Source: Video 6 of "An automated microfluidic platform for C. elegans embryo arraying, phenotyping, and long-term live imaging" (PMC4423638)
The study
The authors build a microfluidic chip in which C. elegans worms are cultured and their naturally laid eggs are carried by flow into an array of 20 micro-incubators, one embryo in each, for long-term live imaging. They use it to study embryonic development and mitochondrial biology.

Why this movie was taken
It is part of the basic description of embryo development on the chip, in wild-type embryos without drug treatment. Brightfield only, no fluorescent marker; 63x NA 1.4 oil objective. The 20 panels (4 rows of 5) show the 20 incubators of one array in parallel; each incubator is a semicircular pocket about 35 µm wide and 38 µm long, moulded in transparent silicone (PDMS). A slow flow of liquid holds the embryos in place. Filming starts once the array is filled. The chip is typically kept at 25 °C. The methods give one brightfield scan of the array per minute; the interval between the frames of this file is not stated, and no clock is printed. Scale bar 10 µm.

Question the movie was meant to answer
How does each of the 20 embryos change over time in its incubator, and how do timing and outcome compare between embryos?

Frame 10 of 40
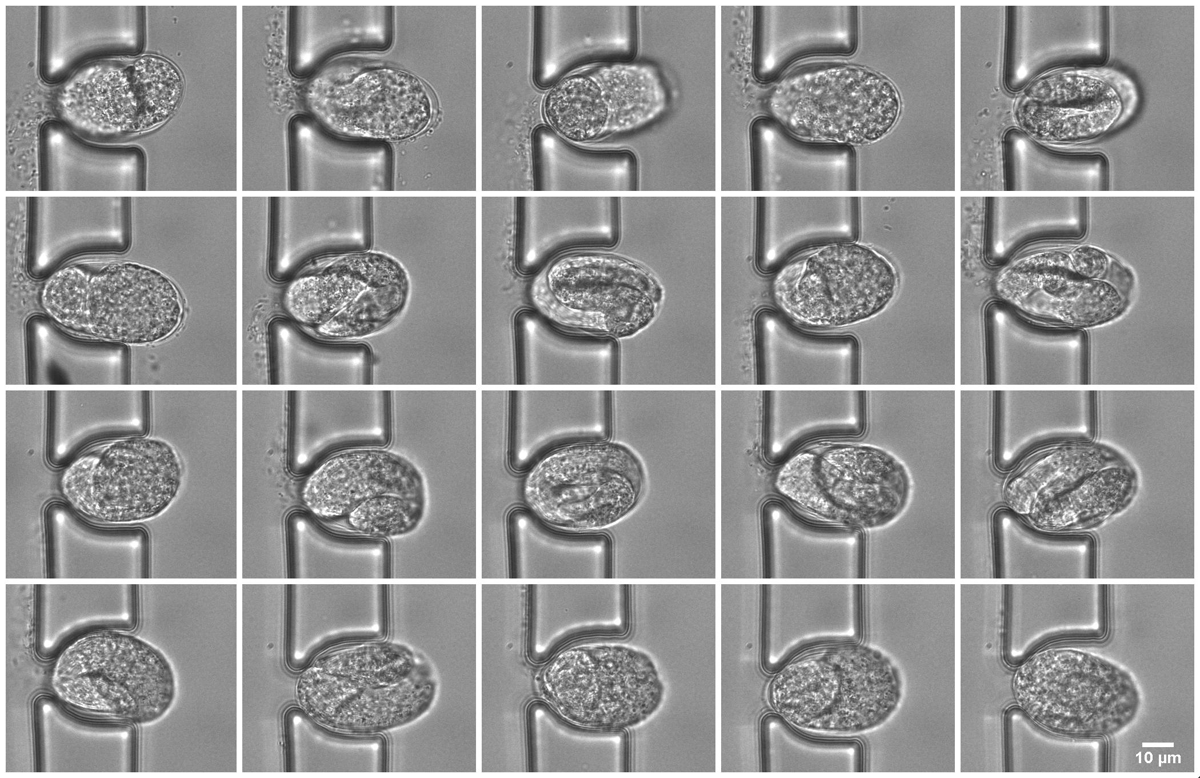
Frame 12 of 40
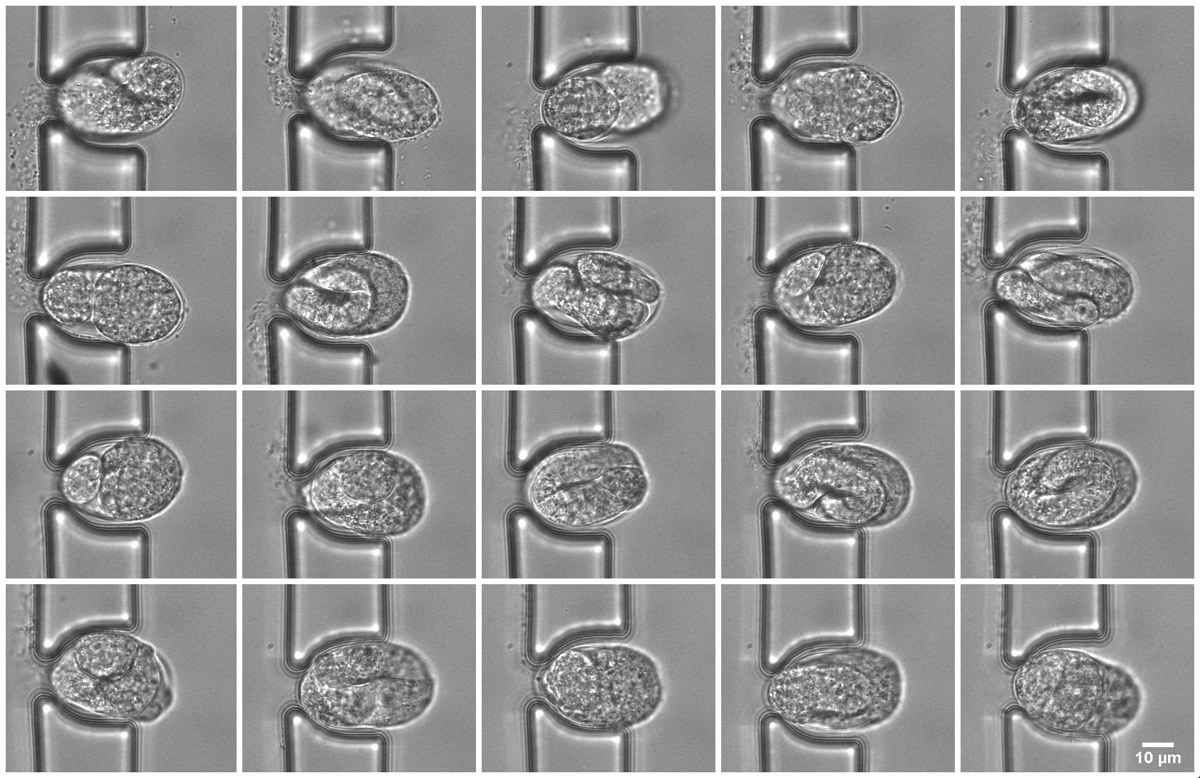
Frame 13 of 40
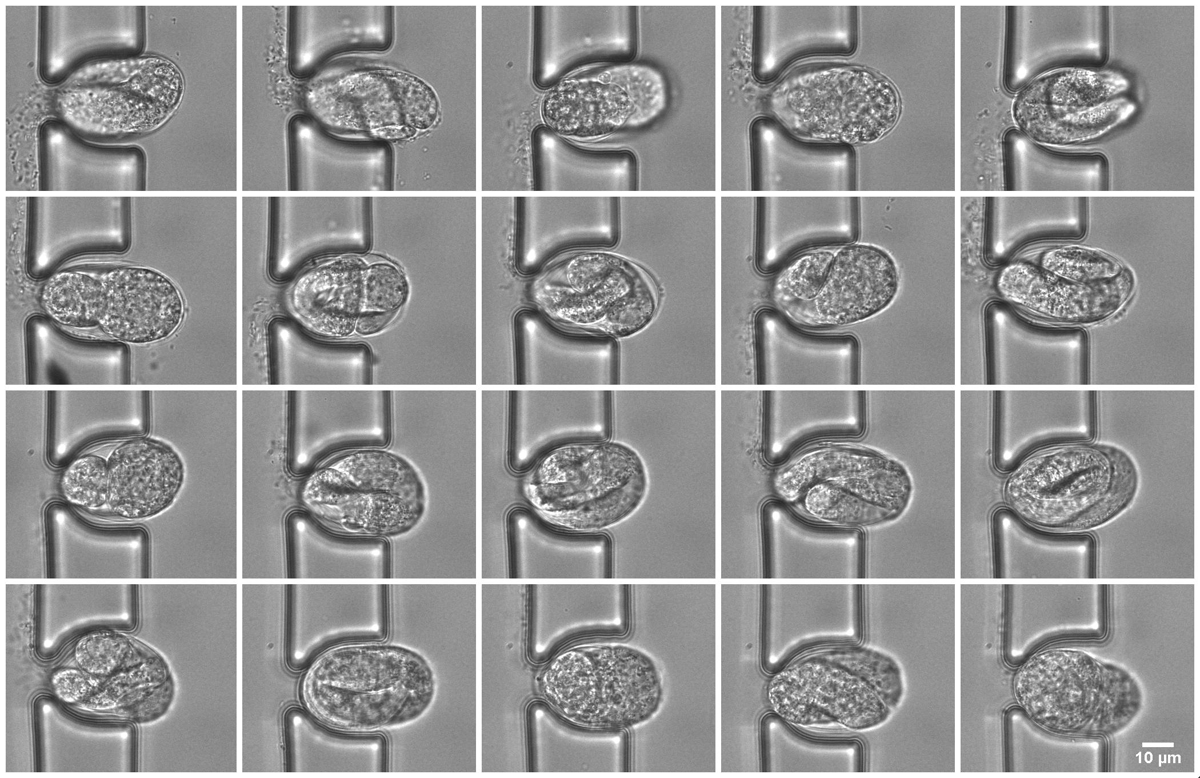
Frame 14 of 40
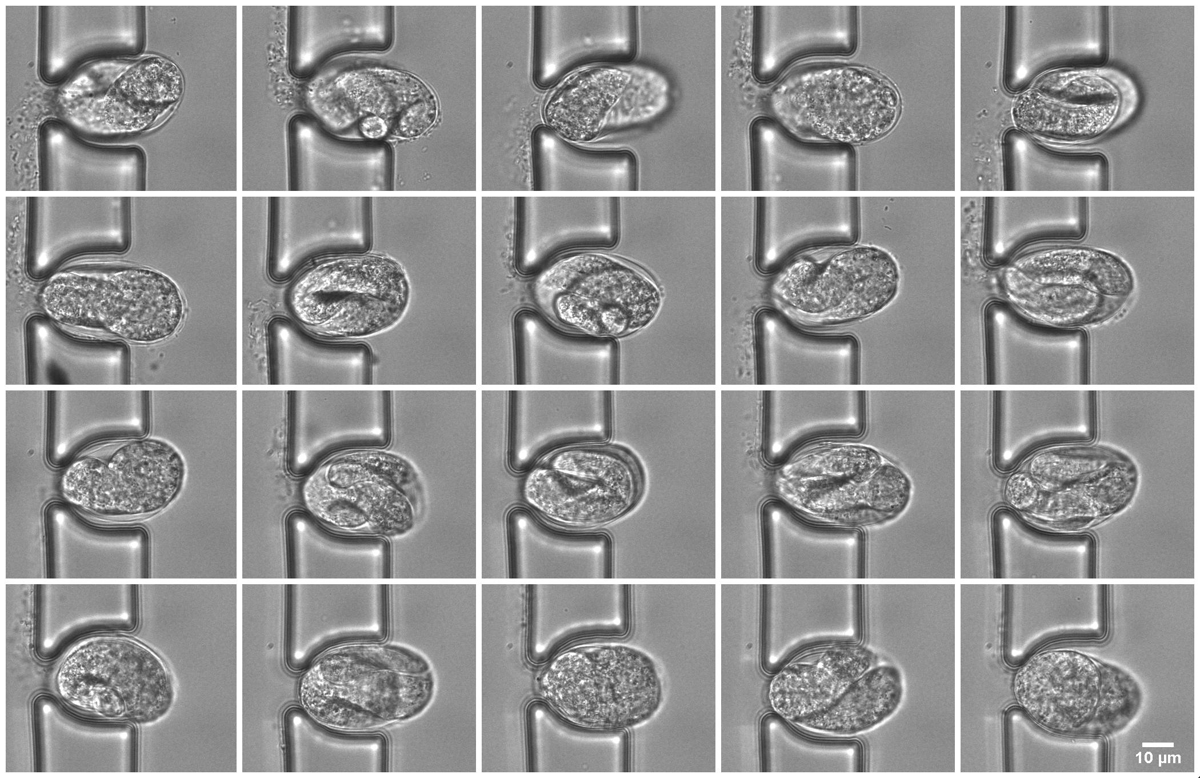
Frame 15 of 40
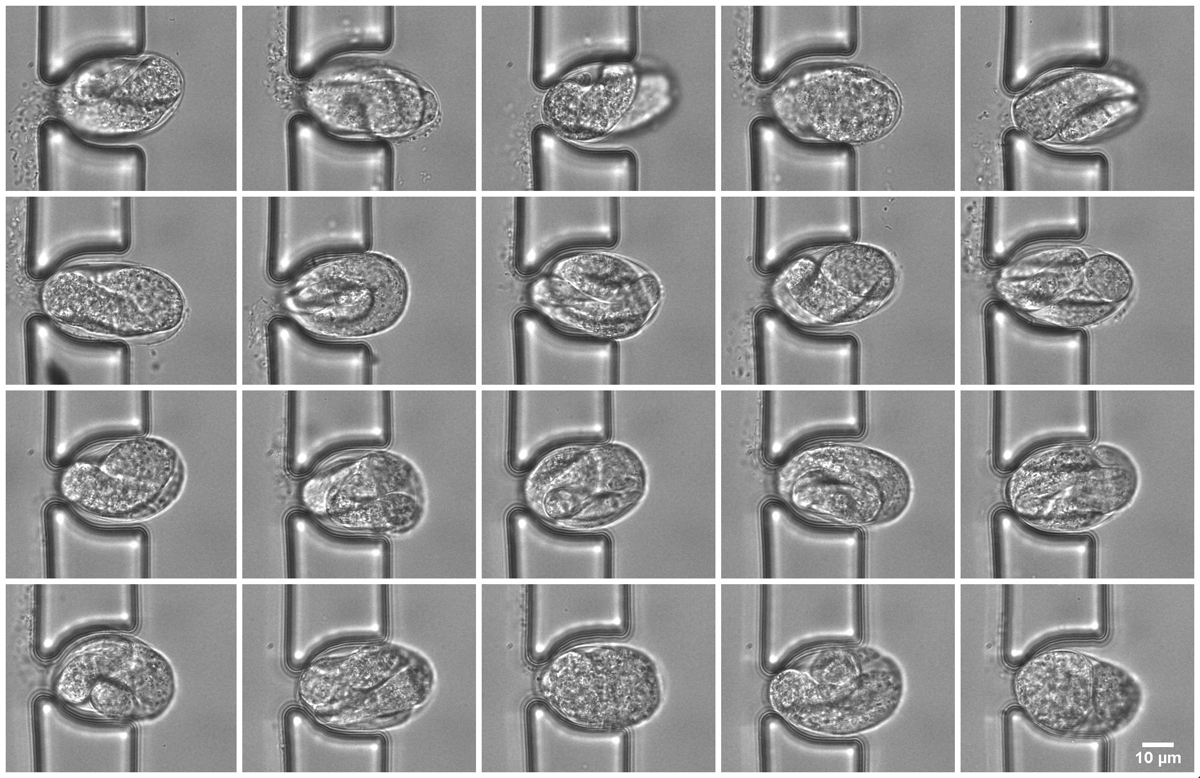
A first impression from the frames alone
An embryo that stalled at early bending later changes shape repeatedly without ever forming narrow limbs. Seen: a shallow flank notch appears by about frame 10 and hardly deepens until about frame 26. From frames 27-35 the body shows a cleft between two lobes, then almost no cleft, then clefts on other sides and a waist, while staying thick and granular. Established: normal embryos start muscle movement soon after early elongation, and muscle-defective embryos arrest near two-fold and paralysed. Inference: movement without elongation is the opposite of muscle paralysis. It suggests a defect in epidermal squeezing, enclosure or attachment, with some contractility kept and switched on very late. Two separate clocks, one for shape and one for contractility, could have come apart in this wild-type embryo.

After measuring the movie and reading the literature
Stunted worm embryo moves without lengthening
One of twenty untreated worm embryos folded very slowly, then changed shape and apparently turned inside its shell without becoming worm-shaped before the film ended; embryos that move despite failed body shaping are already known, but muscle was not tested here.

What could not be tested comes first. Muscle contraction, its start and the epidermal cause are not measurable in frames about 13-16 minutes apart. The claim concerns one of twenty embryos; none of four other movies contains an arrested embryo.

The observation is mostly real. In the third incubator of the bottom row a shallow fold appears on one flank around frames 9-14. Eighteen neighbours form narrow limbs and leave empty shells between frames 21 and 35 (31 and the montage); the six staged in a check go from notch to limbs in about 4-7 frames. This embryo needs until frames 28-30 to form a deep cleft. One correction: the fold was not stationary. It deepened and spread slowly throughout, so 'stalled' should read 'very slow'.

Then the clear wedge shrinks, reopens and lies on the opposite flank at frame 34, while the shell edge stays at 144-149 pixels and focus is steady. The step from 33 to 34 fits a mirrored body better than an unmirrored one (0.54 against 0.34), as a roll would give, but five other consecutive pairs do not clearly show this. Turning or bending is the simplest account; muscle is the likely but unproven motor.

Several measurements count against a confident reading. Frame similarity falls to 0.13-0.28, but it also falls in the single dying control. Rounded bright bodies, from about frame 20 at the pole and at 32-35 in or beside the body, suggest cell shedding or decay. Frames 36-40 duplicate 35, leaving only about 1.5 hours after the cleft. The slow isp-1 embryo of Video 9 is still bent and thick at 4:45 h and has limbs at 7:15 h, so a globally slow embryo cut off by the end of filming remains plausible; 'never forms limbs' is not established.

The idea of a separate, late contractility clock is unsupported: movement follows the cleft in the normal order, and weaker earlier contractions would be hidden.

The source does not describe this embryo in the passages, figures and pages opened; its title says 'last alive embryo', and it counts non-viable wild-type embryos as missing bars. Movement with failed shaping is known: most arrested plc-1 embryos twitched vigorously, pak-1;noah embryos roll, and pha-1 embryos twitch late and weakly. This is most likely a sporadic example of a known kind.

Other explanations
(a) Globally slow embryo, about 25%: first twitches at its own 1.5-fold stage, film stops too early for limbs. For: continuous slow notch deepening; the isp-1;hsp-6::gfp embryo of Video 9 shows a notch at 2:15 h, still a bent thick body at 4:45 h, limbs at 7:15 h and an empty shell by 14:45 h, so up to 2.5 h passes there between sampled cleft and limbs, whereas R4C3 has only about 1.5 h. Against: R4C3 becomes lumpy with loose bodies, the isp-1 embryo does not in the sampled frames; R4C3 is nominally wild type.
(b) Rupture or decay with passive tissue movement, about 20%. For: rounded bodies, lobes, waist at 35. Against: wedge shrinks, reopens and changes side with the body largely coherent to 34; R1C4 turns vacuolar without a side-switching wedge, but that is a single control.
(c) Flow, focus, drift or single-plane view, about 5%. Shell edge fixed, focus flat. Only one plane was filmed, so which cleft is seen depends on body rotation; early neighbours hatching (R4C2 by 26, R4C4 by 30) could change flow, but the shell does not move.

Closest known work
All opened by keyword passages, not end to end.
Nearest: PMC2274882. plc-1 loss: 96% of arrested embryos have morphogenetic defects (failed enclosure, gut on exterior, lumpy larvae) and 'most of the arrested embryos twitched vigorously'. Same: movement with failed shaping. Left as new: only an unmarked, nominally wild-type single case with a 4-5 h notch-to-cleft time; its movement is not proven to be twitching.
PMC8551626: pha-1(e2123) combines epithelial defects with delayed, weaker twitching; closest to the two-clock idea; mostly twofold arrest.
PMC5769628: pak-1; noah-1/2 embryos stop elongating yet 'still had muscle contractions and rolled within the eggshell'.
PMC8133775: elongation-arrest screen using twitching as a sign of life or differentiation.
PMC8433184: wild-type controls in related microfluidic incubators, 18.5-48% dead across studies plus a 'Late Hatching' class; the authors implicate their bleaching step and did not see such mortality in the earlier on-chip-laying work, so that rate does not transfer directly.
PMC9448323: muscle-defective embryos arrest twofold; early movement is dorsal-ventral flipping.

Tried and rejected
Coarse texture threshold for clear space failed; the finer one finds the wedges at 29-34 but misses the shallow notch, and fires at the right pole early. The sibling runs of that detector (2,4 and 4,5) used misplaced ellipses and are discarded. Frame correlation rejected as a twitch detector: many panels drop together at pair 15-16 and the dying R1C4 drops late. Textured-area counts did not resolve body size. Mirror test supports a roll in one consecutive pair only.

